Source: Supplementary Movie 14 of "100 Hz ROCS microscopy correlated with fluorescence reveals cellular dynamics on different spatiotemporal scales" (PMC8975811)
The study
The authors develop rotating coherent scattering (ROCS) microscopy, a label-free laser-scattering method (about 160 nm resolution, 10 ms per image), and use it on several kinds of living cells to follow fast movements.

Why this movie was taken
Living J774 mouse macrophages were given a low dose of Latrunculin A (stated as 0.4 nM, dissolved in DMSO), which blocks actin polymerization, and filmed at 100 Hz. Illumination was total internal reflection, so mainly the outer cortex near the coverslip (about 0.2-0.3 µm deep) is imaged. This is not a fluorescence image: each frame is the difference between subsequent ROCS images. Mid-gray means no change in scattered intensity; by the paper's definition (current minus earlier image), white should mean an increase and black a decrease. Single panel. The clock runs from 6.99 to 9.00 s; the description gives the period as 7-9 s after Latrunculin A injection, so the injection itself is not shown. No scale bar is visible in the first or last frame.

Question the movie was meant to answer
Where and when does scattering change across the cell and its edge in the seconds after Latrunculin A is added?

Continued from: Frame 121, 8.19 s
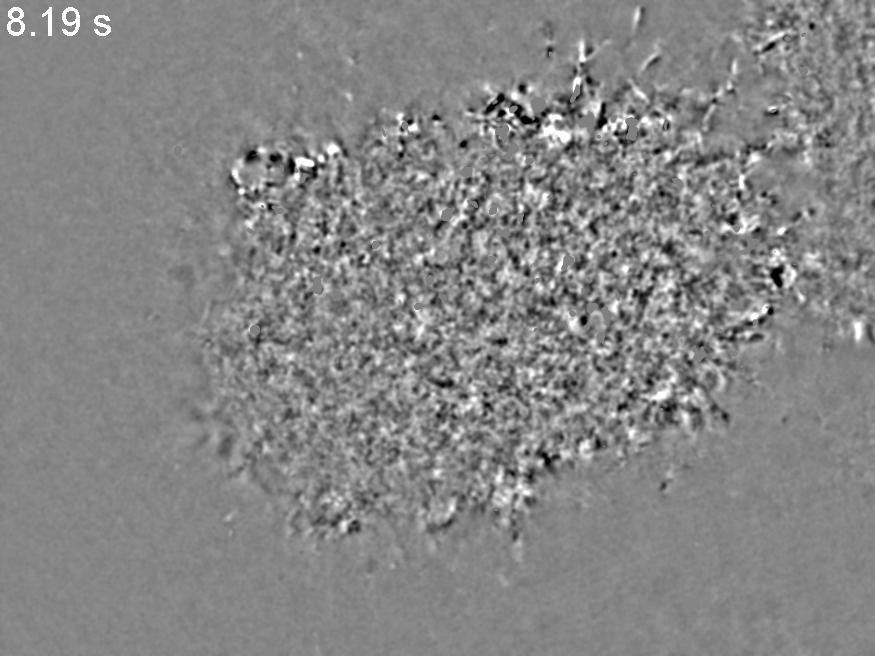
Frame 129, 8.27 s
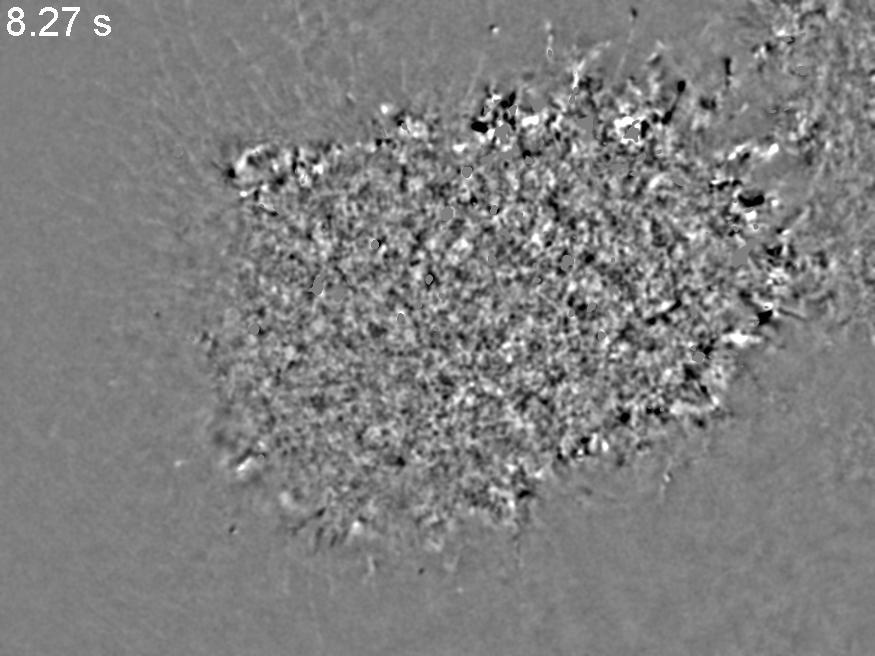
Both macrophages stay anchored, but the margin facing the neighbour moves more vigorously from about 8.23 to 8.27 s. Short, parallel spokes give bold streaks at 8.24-8.26 s, and strong gains and losses then sit at the same edge at 8.27 s. Many thin processes or small folds are probably swaying at once here; the edge itself does not advance or retract, so this looks like a burst of motion rather than failing support.

The corner fold closes into a bold ring at 8.26 s and opens into an arc by 8.27 s. At the lower corner away from the neighbour, gain at 8.20 s, loss at 8.26 s and gain at 8.27 s again fit an attached flap.

The long adherent filopodia beyond the corner fold, still until now, change together at 8.27 s and appear as faint threads fanning over the glass. The undifferenced recording of this cell shows filopodia there, and their contrast rises by about a fifth around this moment, so they probably dipped closer to the glass or shifted slightly. A nudge from arriving solution or an optical change could do the same; growth over this distance within 10 ms is implausible. It is the first coordinated change in the periphery, but its cause cannot be told yet.

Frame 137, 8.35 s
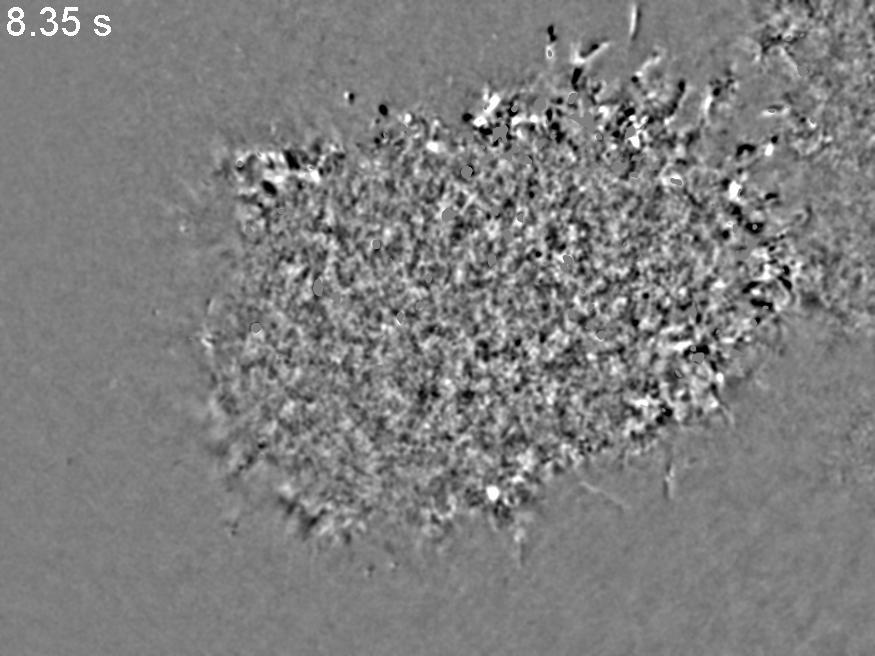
The macrophages stay anchored, and the most visible motion is in the filopodia-like shafts above the upper edge. Several give bold, differently angled streaks through 8.30-8.35 s while their positions hold. Independent swaying on persistent roots still fits best, and with no shared direction, a steady flow pushing them all is less likely.

On the lower margin, one small site flares at 8.28 s and 8.31-8.32 s, then gives a compact, nearly pure gain at 8.35 s. A membrane fold, vesicle or process base probably dipped closer to the glass there, though a 10 ms gain cannot be called new assembly. A fine fibre stretching obliquely from this margin shows at 8.34-8.35 s, and the longer process beside it moves again.

Beyond the corner fold, the threads fade by 8.35 s, but the filopodia that drew them have not returned to their old state: in the undifferenced recording they stay about a quarter more contrasted and slightly displaced. A still filopodium cancels in a difference image, so fading threads mean that the shift is over. The flicker on the half nearer the neighbour is also a few percent stronger than before. A lasting, mild change has begun, but drug, arriving solution or optics could each cause it.

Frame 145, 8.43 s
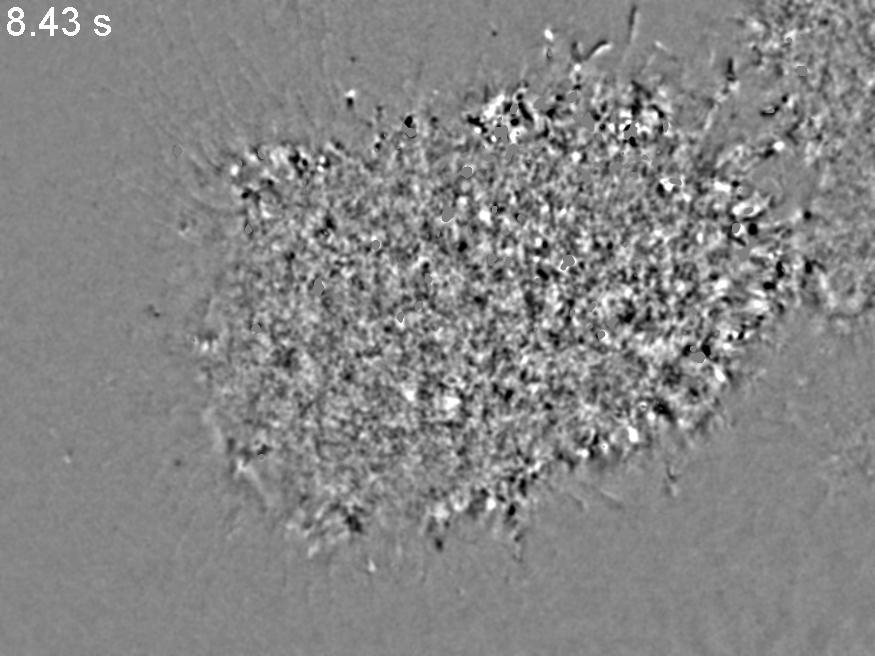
Both macrophages stay anchored, but the main cell's underside gives a brief burst of motion: at 8.37 s the changes beneath its centre are about a third stronger than usual, and by 8.38 s they are back near their previous level. Most of the footprint takes part, so a shared jolt of membrane and cortex, or a small shift of the whole sample, is more likely than one local event. The streaks at 8.38 and 8.42 s are no better aligned than in ordinary frames, so they do not repeat the order seen at 8.18 s.

Low on the side facing the neighbour, a forked set of long streaks reaches inward from the margin at 8.36 s and is largely gone by 8.38 s. A fold, or a bundle rooted in the cortex, probably moved sideways and then paused.

The threads beyond the corner fold reappear at 8.39 s and fan out more widely at 8.43 s, as expected if the adherent filopodia there shift again. Flicker under the half away from the neighbour now runs roughly a tenth above its earlier level. In other cells, latrunculin B makes the membrane fluctuate more as it weakens actin's hold, though over minutes [PMC7614533]. A loosening cortex is therefore possible, but not shown.

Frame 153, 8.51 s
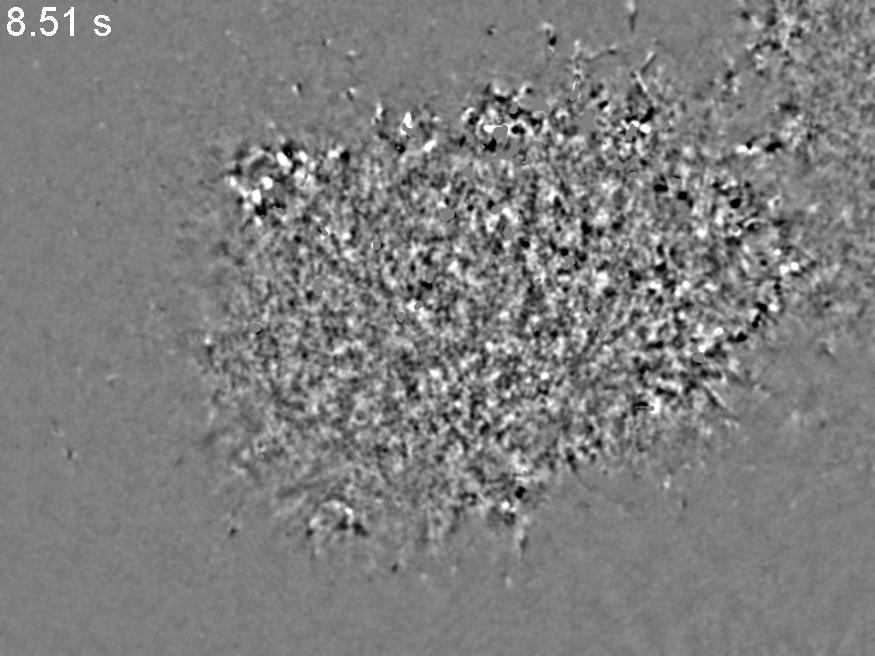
Both macrophages stay anchored, but the main cell's underside is becoming more restless: by 8.50 s the flicker under its centre is about a sixth stronger than at the start. Membrane less firmly held by the cortex would do this, and so would anything that strengthens scattering near the glass.

A curved structure now moves at the lower corner away from the neighbour. It appears as an arc near 8.50 s and as a small arch of gain beside loss at 8.51 s, where earlier notes described compact flashes. An attached membrane flap or small ruffle lifting and settling along its rim would do this, although two frames cannot show new assembly.

Low on the half nearer the neighbour, the cortex at 8.51 s gives fine oblique streaks, with short spokes at the adjoining margin. Membrane and cortex there probably shifted together briefly, as at 8.18 s, but the streaks do not prove aligned actin bundles.

The upper corner fold forms a ring at 8.47 s and a strong cluster at 8.51 s. The threads beyond it show at 8.50 s but have nearly vanished by 8.51 s. In the undifferenced recording, the adherent filopodia there are just starting to dim, so the first filopodial loss may be beginning, though this is too early to separate from an optical change.

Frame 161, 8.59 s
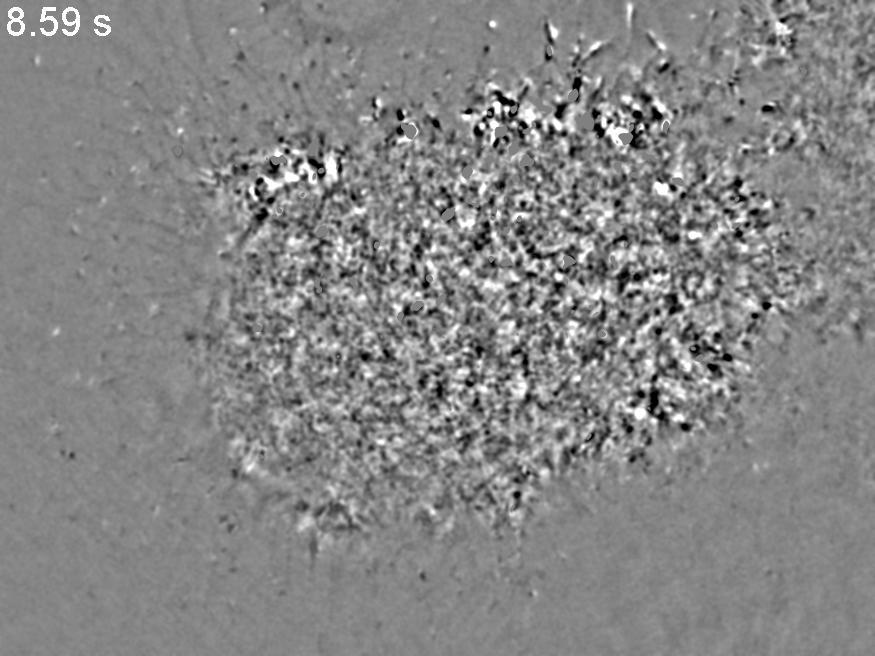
The macrophage's long adherent filopodia now begin to give way. Beyond the corner fold their threads strengthen from 8.54 s, and compact specks multiply among them, from about six per frame to nearly forty by 8.59 s. The specks keep to their own sites while flipping between gain and loss, so they are unlikely to be free particles drifting in. In the undifferenced recording of this cell the filopodia dim rapidly over the same interval, with short spurs and beads beside some shafts by 8.57 s. Filopodial tips and membrane swellings working loose as the actin core weakens would fit, although arriving solution that alters adhesion or optics could contribute.

Above the upper edge, several filopodia-like shafts streak together from 8.55 s, and motion there is about 40% above its earlier level. The cortex under the cell centre flickers about a fifth more than at the start, as a loosened cortex might, while the neighbour's visible part has started to quieten.

The corner fold changes from a ring to a band running along the upper margin from 8.52 s, supporting a longer flexible edge. A new site on the side away from the neighbour, near the lower corner, alternates gain, loss and gain at 8.54-8.56 s, probably a small flap rocking. The cell body has not retracted.

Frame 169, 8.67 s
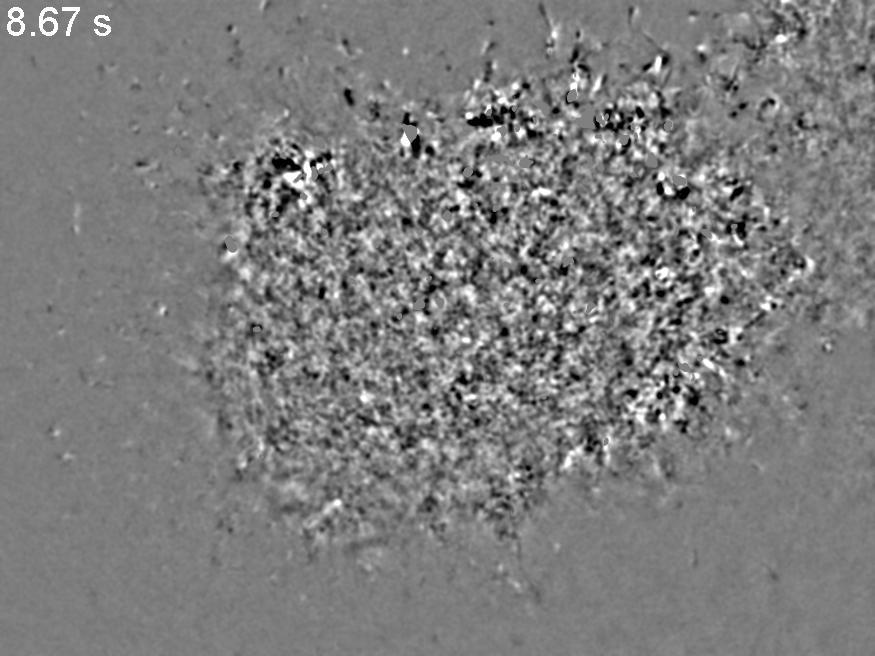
The macrophage's filopodia keep fading while its cortex stays at its most restless: flicker under the centre is about a quarter above its starting level, and at the upper corner fold over a third. Beyond that corner the threads have nearly vanished by 8.67 s while specks remain active. In the undifferenced recording, the filopodia there are disappearing from their tips back toward the cell, as expected if their backbones withdraw or peel from the glass. A compact bright body among them, probably a particle on the glass, also dims, so a general change in the optics or solution may account for part of the fading.

The strongest reversible motion inside the cell is a compact site just within the upper part of the margin facing the neighbour. It gives gain at 8.59 s, loss at 8.60 s, and crescents of strong loss at 8.64 and 8.67 s beside a probably saturated patch. A membrane fold or vesicle rocking in the evanescent field would do this.

On the same side, at 8.67 s, a thin beaded line of gain and loss traces the pointed margin toward the neighbour, probably a flexible membrane edge or marginal fibre shifting rather than advancing. At the lower corner away from the neighbour, an oblique loss at 8.66 s becomes gain at 8.67 s, again fitting an attached flap. The neighbour is now clearly quieter.

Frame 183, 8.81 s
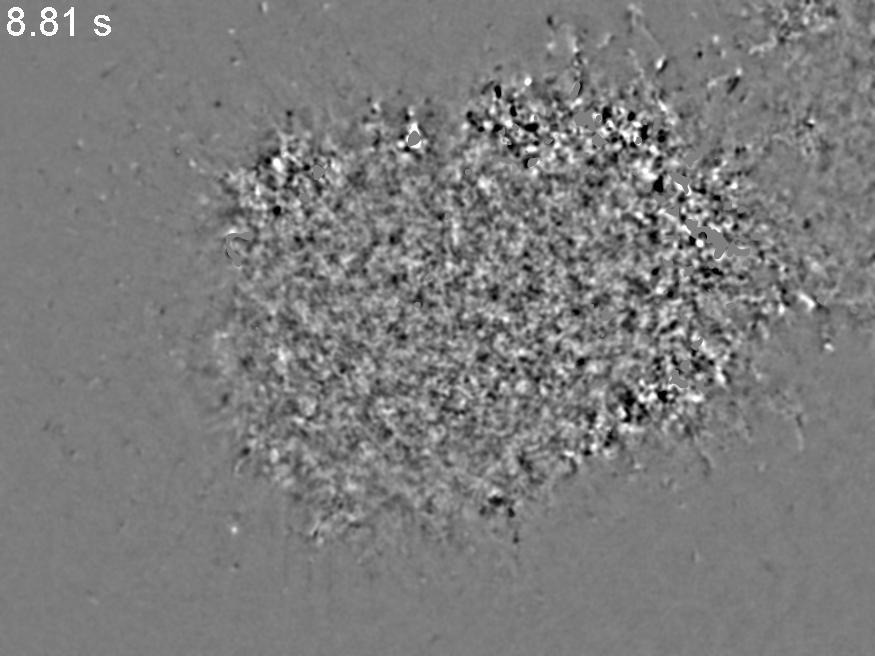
The macrophage now switches from heightened to weakening flicker, while material gathers inside the margin facing the neighbour. From about 8.69 s, flat, probably saturated patches appear along the upper part of that margin, and by 8.81 s they form an oblique chain amid strong gains and losses. In the undifferenced recording, scattering there rises by about 60% between 8.56 and 8.80 s, as expected if membrane or a fold settles closer to the glass or thickens as nearby filopodia withdraw. Whitish streaks pointing toward the neighbour at 8.79 s suggest a moving sheet or bundle, although the outline has not clearly advanced.

From about 8.72 s the flicker subsides across the whole footprint, and by 8.81 s it is below its starting level under the centre and the half away from the neighbour. Coarse bands low on the neighbour's side at 8.76 s interrupt this only briefly. The centre's scattering has hardly fallen, so its membrane has probably become less mobile rather than lifted out of view; a deeper-reaching light field could also hide a lift.

The neighbour quietens further and specks on the glass thin out, while some fine processes still sway beyond the lower margin. Filopodial loss, then gathering at the edge, fits a Latrunculin response, but an effect of the injected solution is not excluded.

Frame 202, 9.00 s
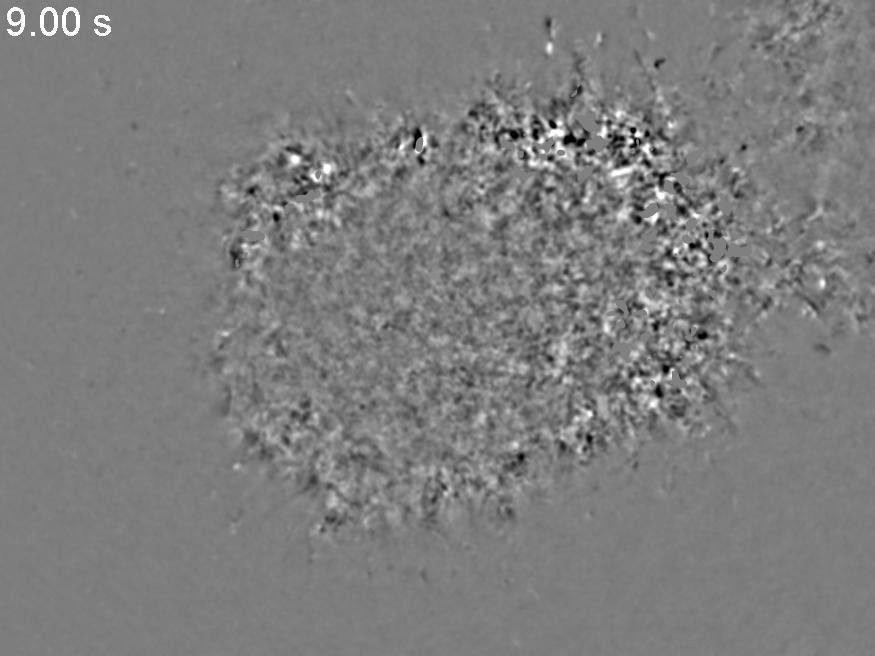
The macrophage's central underside quietens progressively, leaving its margin as the liveliest part. From 8.84 to 9.00 s the flicker fades across the middle and the half away from the neighbour, to less than half its starting level. The rim weakens too, but only to roughly three-quarters of its starting level, so it stands out, broadest on the neighbour's side. In the undifferenced recording, scattering from the centre drops by only about an eighth from its peak, so lifting out of the evanescent field is not enough; the membrane probably moves less, perhaps because tension rises as the edge draws in. Light reaching deeper after the solution changed could also keep a lifted centre bright. Remaining structures stay sharp, which argues against simple focus drift.

Flat patches persist facing the neighbour, appear farther inside that margin, and return near the corner fold, where scattering continues to rise, so membrane or folds are gathering there. The outer fringe facing the neighbour and the specks beyond the corner fold are almost silent. The undifferenced recording shows why: most long filopodia there have faded, leaving stubs, while the cell body's edge has moved little. Filopodia have thus been lost from view or withdrawn before the body retracts. This is the likely Latrunculin response, though dimming of a fixed body on the glass shows that part of the change may be optical.

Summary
A macrophage holds its underside near the glass with an actin-myosin cortex, adhesions and membrane tension, while filopodia and folds probe from its margin. Latrunculin A binds actin monomers, so it should starve filaments that turn over, though 0.4 nM is far below the usual doses.

From 6.99 to about 8.2 s, both macrophages fluctuated at a steady level. Filopodia-like shafts swayed about fixed bases and folds rocked, often reversing within 10-20 ms, too fast for growth to explain. Long adherent filopodia around the cell stayed still and so were invisible here, though the undifferenced recording of the same cell (Supplementary Movie 15) shows them.

At 8.27 s those filopodia changed together. Flicker under the cell then grew, to about a quarter above its starting level by 8.6-8.7 s. From about 8.5 s the filopodia faded from their tips inward amid flickering specks, and the neighbour quietened. From about 8.69 s, saturated patches gathered inside the margin facing the neighbour. From about 8.72 s flicker fell everywhere, and by 9.00 s a weakened but still lively rim surrounded a muted centre. The main cell body hardly retracted.

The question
The movie answers where and when clearly. Changes covered the whole footprint and were strongest at the upper edge, the far upper corner and the side facing the neighbour until about 8.2 s. They spread to the surrounding filopodia at 8.27 s and again from 8.5 s, peaked under the cell at 8.6-8.7 s, then withdrew to a rim lying farther inside the margin facing the neighbour (9.00 s).

It does not prove by itself that Latrunculin caused this. In Supplementary Movie 16, a cell given DMSO without the drug stayed steady from 2 to 20 s, whereas a drug-treated cell lost its filopodia abruptly, which favours the drug. But that is one cell each, and a fixed bright body on the glass dimmed here too, so a change in solution or optics may contribute. Difference images show change, not how much actin remains.

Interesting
First, the cortex grew restless before it went quiet. Weakened actin may have freed the membrane; in other cells, latrunculin B increases membrane fluctuations over minutes [PMC7614533]. I am confident of the order, but not of the cause. Simultaneous F-actin imaging with DMSO controls would test it.

Second, the central flicker fell by more than half while scattering there dropped only about an eighth. Less mobile membrane, perhaps under more tension, fits better than membrane simply lifting away. In Movie 15 the centre keeps dimming after 9 s and partly rebrightens by about 17 s, but the filopodia do not return. My confidence is moderate. Interference-reflection imaging of height and tether-pulling for tension would separate these.

Third, filopodia faded before the cell body moved, as if their thin actin bundles were the most vulnerable. The accompanying specks kept to fixed sites, so they may be filopodial tips or membrane swellings. My confidence is moderate for the loss and low for the identity of the specks. A membrane label with an F-actin label would tell withdrawal from detachment, and a dye in the injected solution would time its arrival.

